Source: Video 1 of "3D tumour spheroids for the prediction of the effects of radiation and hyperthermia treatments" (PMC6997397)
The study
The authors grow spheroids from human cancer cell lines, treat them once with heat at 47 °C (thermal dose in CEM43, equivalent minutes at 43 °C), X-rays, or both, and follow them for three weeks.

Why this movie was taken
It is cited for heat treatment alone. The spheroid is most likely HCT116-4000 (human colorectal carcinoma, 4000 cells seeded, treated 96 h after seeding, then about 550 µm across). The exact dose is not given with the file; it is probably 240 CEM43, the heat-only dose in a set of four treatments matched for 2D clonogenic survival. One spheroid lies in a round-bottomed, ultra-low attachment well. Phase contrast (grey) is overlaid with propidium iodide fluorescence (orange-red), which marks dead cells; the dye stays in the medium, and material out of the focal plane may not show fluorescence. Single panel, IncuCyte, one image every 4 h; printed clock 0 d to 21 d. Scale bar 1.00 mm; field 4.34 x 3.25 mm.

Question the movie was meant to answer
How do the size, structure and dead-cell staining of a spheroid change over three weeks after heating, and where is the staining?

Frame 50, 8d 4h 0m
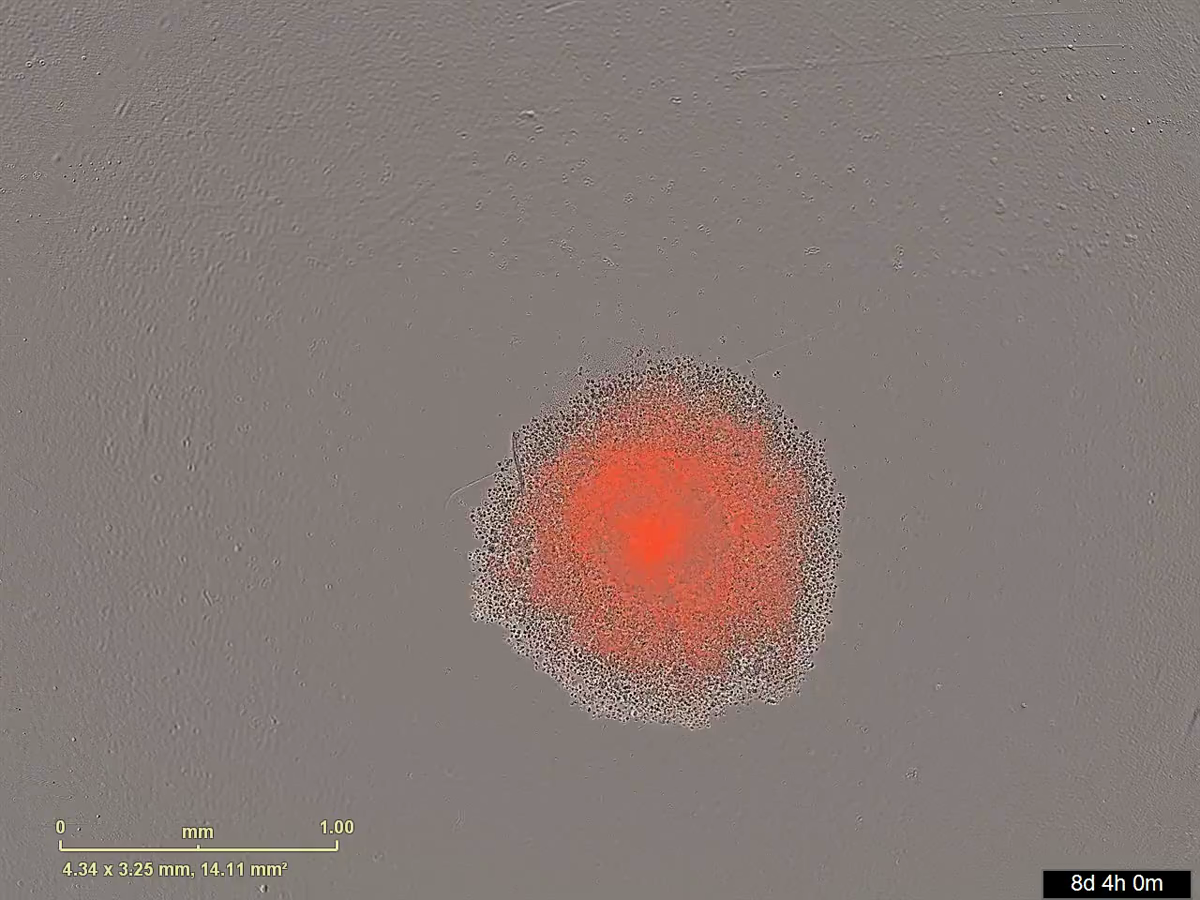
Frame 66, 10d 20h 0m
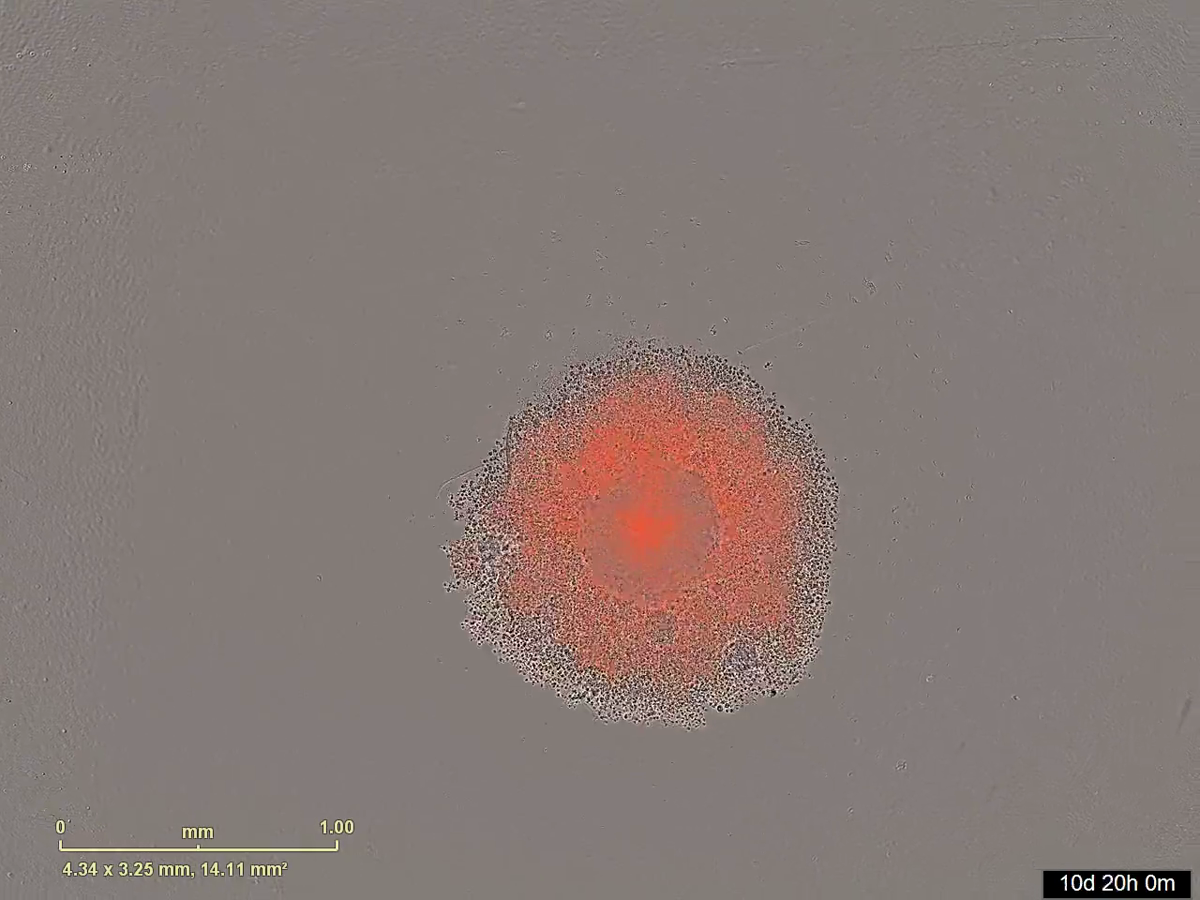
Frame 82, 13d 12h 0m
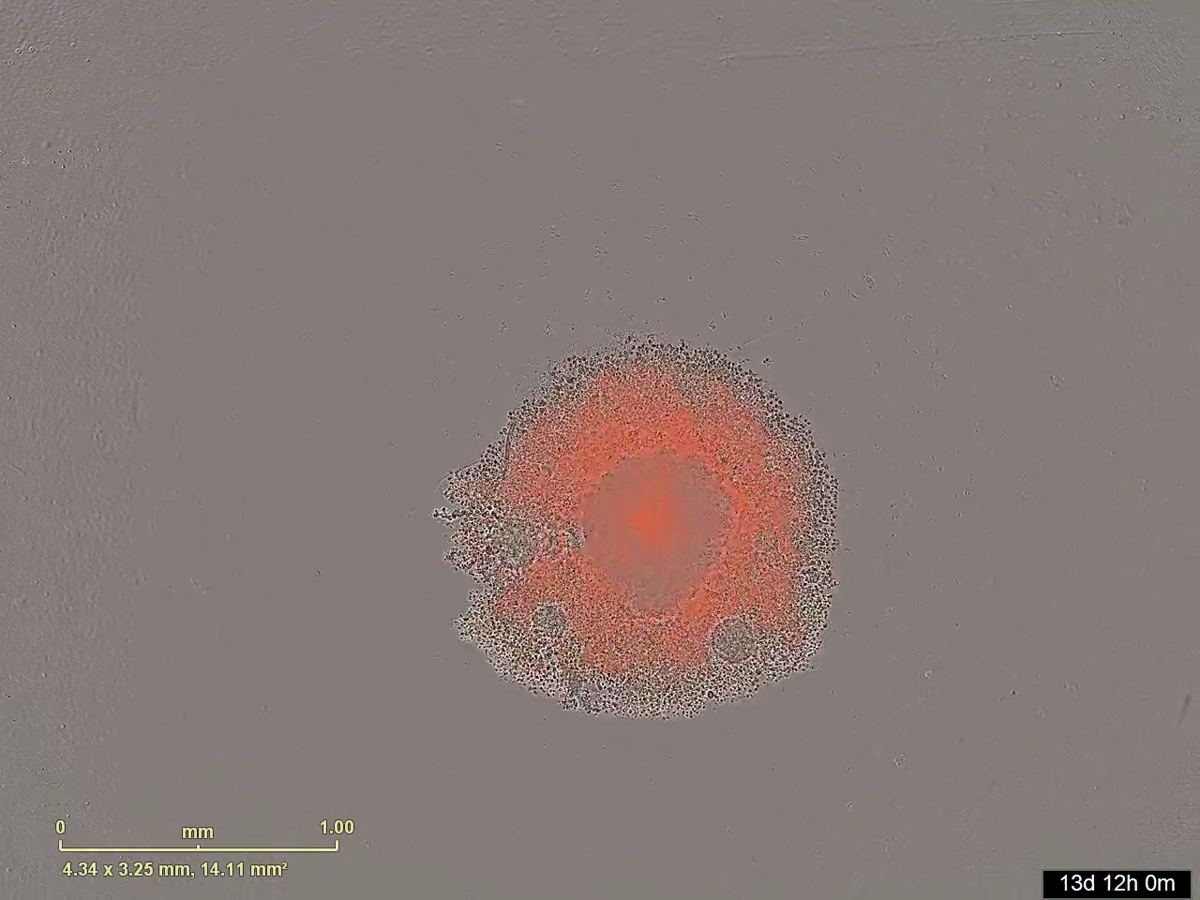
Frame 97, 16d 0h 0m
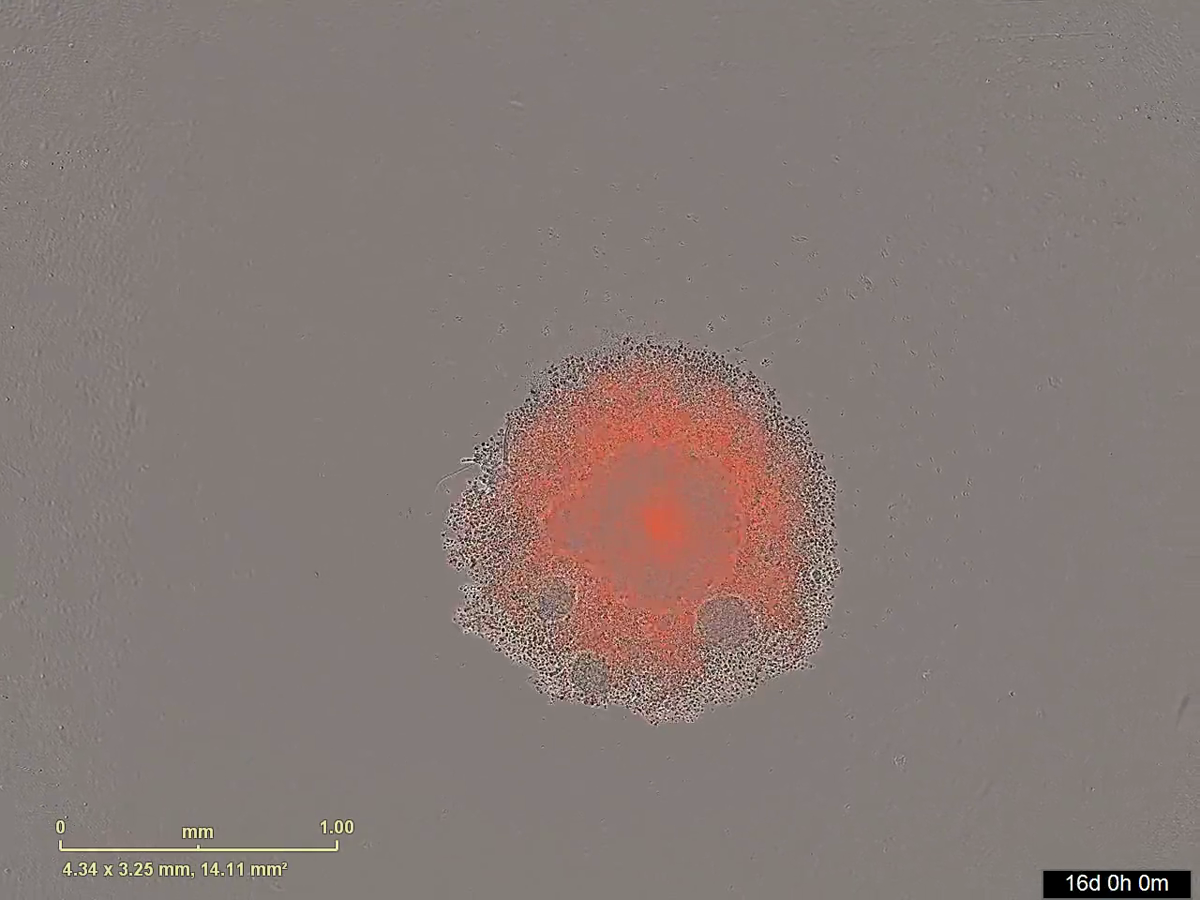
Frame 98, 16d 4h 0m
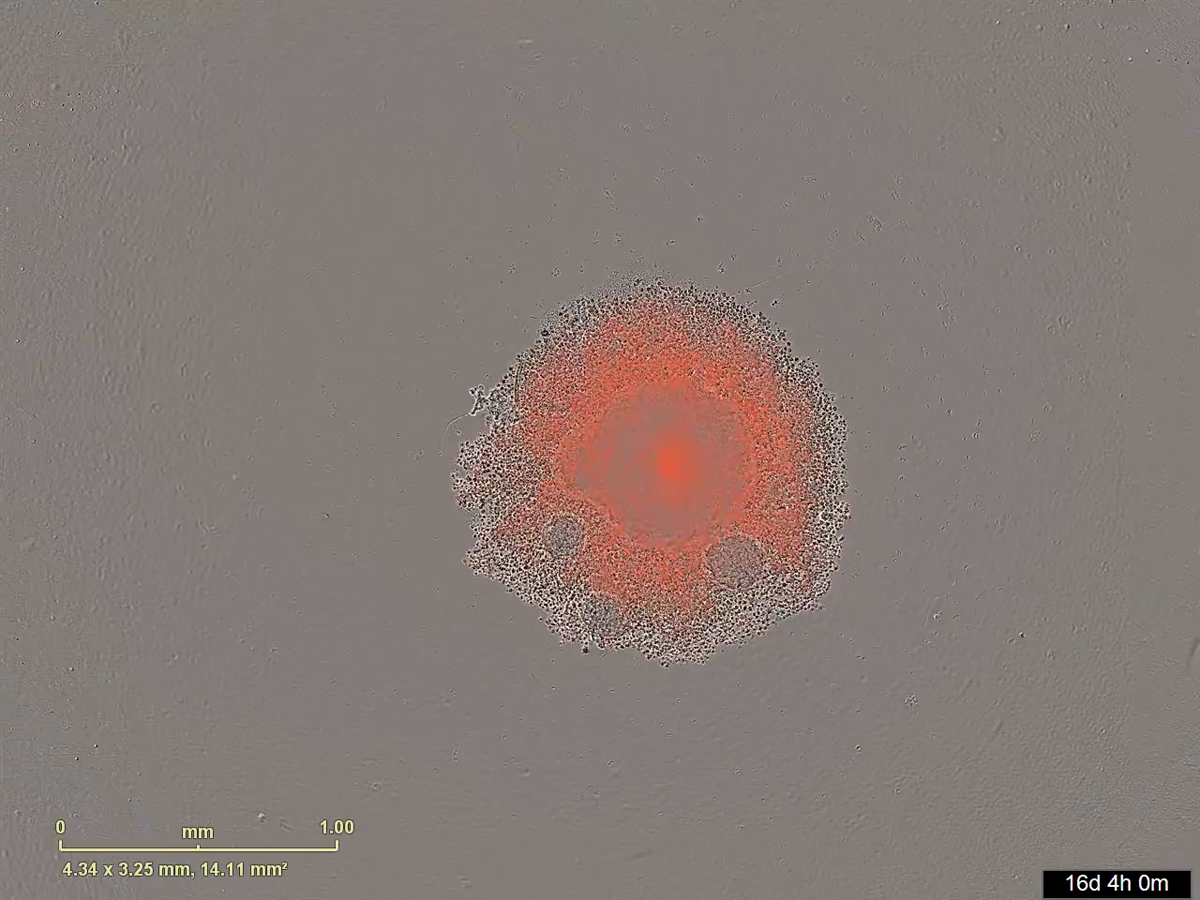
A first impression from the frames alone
Relapse starts inside the dead heap at several separate sites, not as one regrowing rim. Seen: from about day 8 weakly stained patches stand out at different places, round up, sharpen and enlarge, while a pale disc develops in the middle. Known: a loose aggregate needs living, adhesive, contractile cells to round and compact. Inference: several survivor groups, perhaps each from very few cells, each founded a microspheroid. Relapse would then be a set of independent events whose number could measure surviving fraction inside a 3D tumour more directly than total size does.

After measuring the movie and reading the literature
Heated tumour ball regrows from several clumps
In one heated tumour spheroid that falls apart, a large central mass and four clear smaller round clumps grow within the dead-cell heap and three of the four join the central mass, an outcome the authors already state briefly.

No test here proves that the clumps are alive or shows how many cells founded them; the movie has no live-cell, division or lineage marker. What can be checked is whether separate bodies form, and they do.

The heated spheroid loosens during the first week into a heap of largely dead material. Four clear compact clumps then appear in it besides a central body. The clearest is a vague patch near day 8-9, about 105 um at day 10.5 and 190-195 um by day 16-17. A second grows from about 70 to 155 um. A third and a fourth become recognisable only around days 15-16. Three of four join the central body between days 17 and 20.5. They persist through stage jumps, and propidium iodide was lower inside than around them at 32 of 36 fits.

Some measurements went against a clean story. The automatic fit beat chance positions at only 18 of 36 frames and its diameters rise and fall, so the sizes above rest on readings by eye. The fourth clump differs little in staining at first.

The headline also needs narrowing. A smooth central body is present throughout, reaching a minimum near 510 um at day 12 and about 740 um at day 20.8, while its core staining falls and rises again. At day 16 it has roughly 36 times the volume of the largest satellite if both are spheres. Relapse in this spheroid is a main central regrowth plus satellites.

Rounding, apparent growth and fusion make living cells the likeliest cause (about 85%). Founding by very few cells is unproved: extrapolating one of four nodules gives about 5-17 cells on day 0, or one with faster early growth. The fourth looks like an irregular clump that compacted.

Other movies give one weak repeat in three: a small ring in Video 3, a pale lobe only in Video 4, none in radiation-only Video 2. With one spheroid per treatment this is no dose test.

The paper already says that spheroids 'disintegrated and reformed from at least one cluster of growing cells', citing this video, and Figs. 7 and 1D show separate nodules after heat. I read Figs. 2-6 only through captions and text. The group's model has spheroids re-form from survivors; inferring regenerating units from regrowth goes back to at least 1987; a later paper meets several bodies in one image and takes the largest.

What is left is detail on timing and fusion, and an untested proposal to count nodules as survivors. Fusion, late appearance, one focal plane and a dominant centre would bias such a count.

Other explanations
1. Shed multicellular fragments containing survivors re-round and then grow. For: D (1 of 4) begins as an irregular clump and compacts. Against: A and B first show as small rings inside the heap. About 40% for at least some nodules; compatible with multi-site regrowth, not with clonality.
2. Enlargement by gathering loose living neighbours more than by division. For: cells untracked, no EdU, automatic sizes noisy. Against: gradual growth by eye with sharp boundary. About 20%.
3. Nodules bud off the central body. Against: 4 of 4 are first seen apart from it and 3 of 4 later join it; out-of-plane links cannot be seen. About 5%.
4. Focus, stage, codec artefact, or dead lumps. Against: persistence across jumps, inward movement and fusion. Under 3%.
5. Relapse is mainly one central spheroid with minor satellites. For: at d16 centre about 630 um against about 190 um for the largest satellite, about 36-fold in sphere volume (inference). Largely true; it narrows the headline.

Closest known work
Nearest: PMC6997397 (source, opened): same finding stated for this video. Left as new: only the description of 4 satellites, their approximate sizes, timing, and 3 of 4 fusions, and the untested counting idea.
PMC6881451 (opened in passages): same group's model; heated HCT116 spheroids disintegrate at high dose and re-form from survivors drawn to the well centre. No separate nodules in the passages read.
PMC2002203 (opened, first part): infers 'spheroid-regenerating cellular units' by back-extrapolating spheroid regrowth after radiation; same logic, by volume and not by nodule count.
PMC12056507 (opened in passages): X-ray and heat treated FaDu/SAS spheroids; regrowth from viable cells after detachment; in the rare case of several spheroids in an image the largest is used.
PMC8269038 (opened in passages): heat plus radiation spheroid control assay; spheroids may disintegrate and regrow; binary endpoint.

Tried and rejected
Automatic circle fitting: only 18 of 36 fits above the null 95th percentile, B mislocated early, diameters not monotonic; not used for sizes. Broad texture map: shows the central body, misses most satellites. Day-0 founder number: range too wide. Video 3 ring as a full repeat: too small, too little growth. Six literature searches, counting checks (five in all that bear on nodules), found no nodule-counting survival assay; weak evidence of absence.

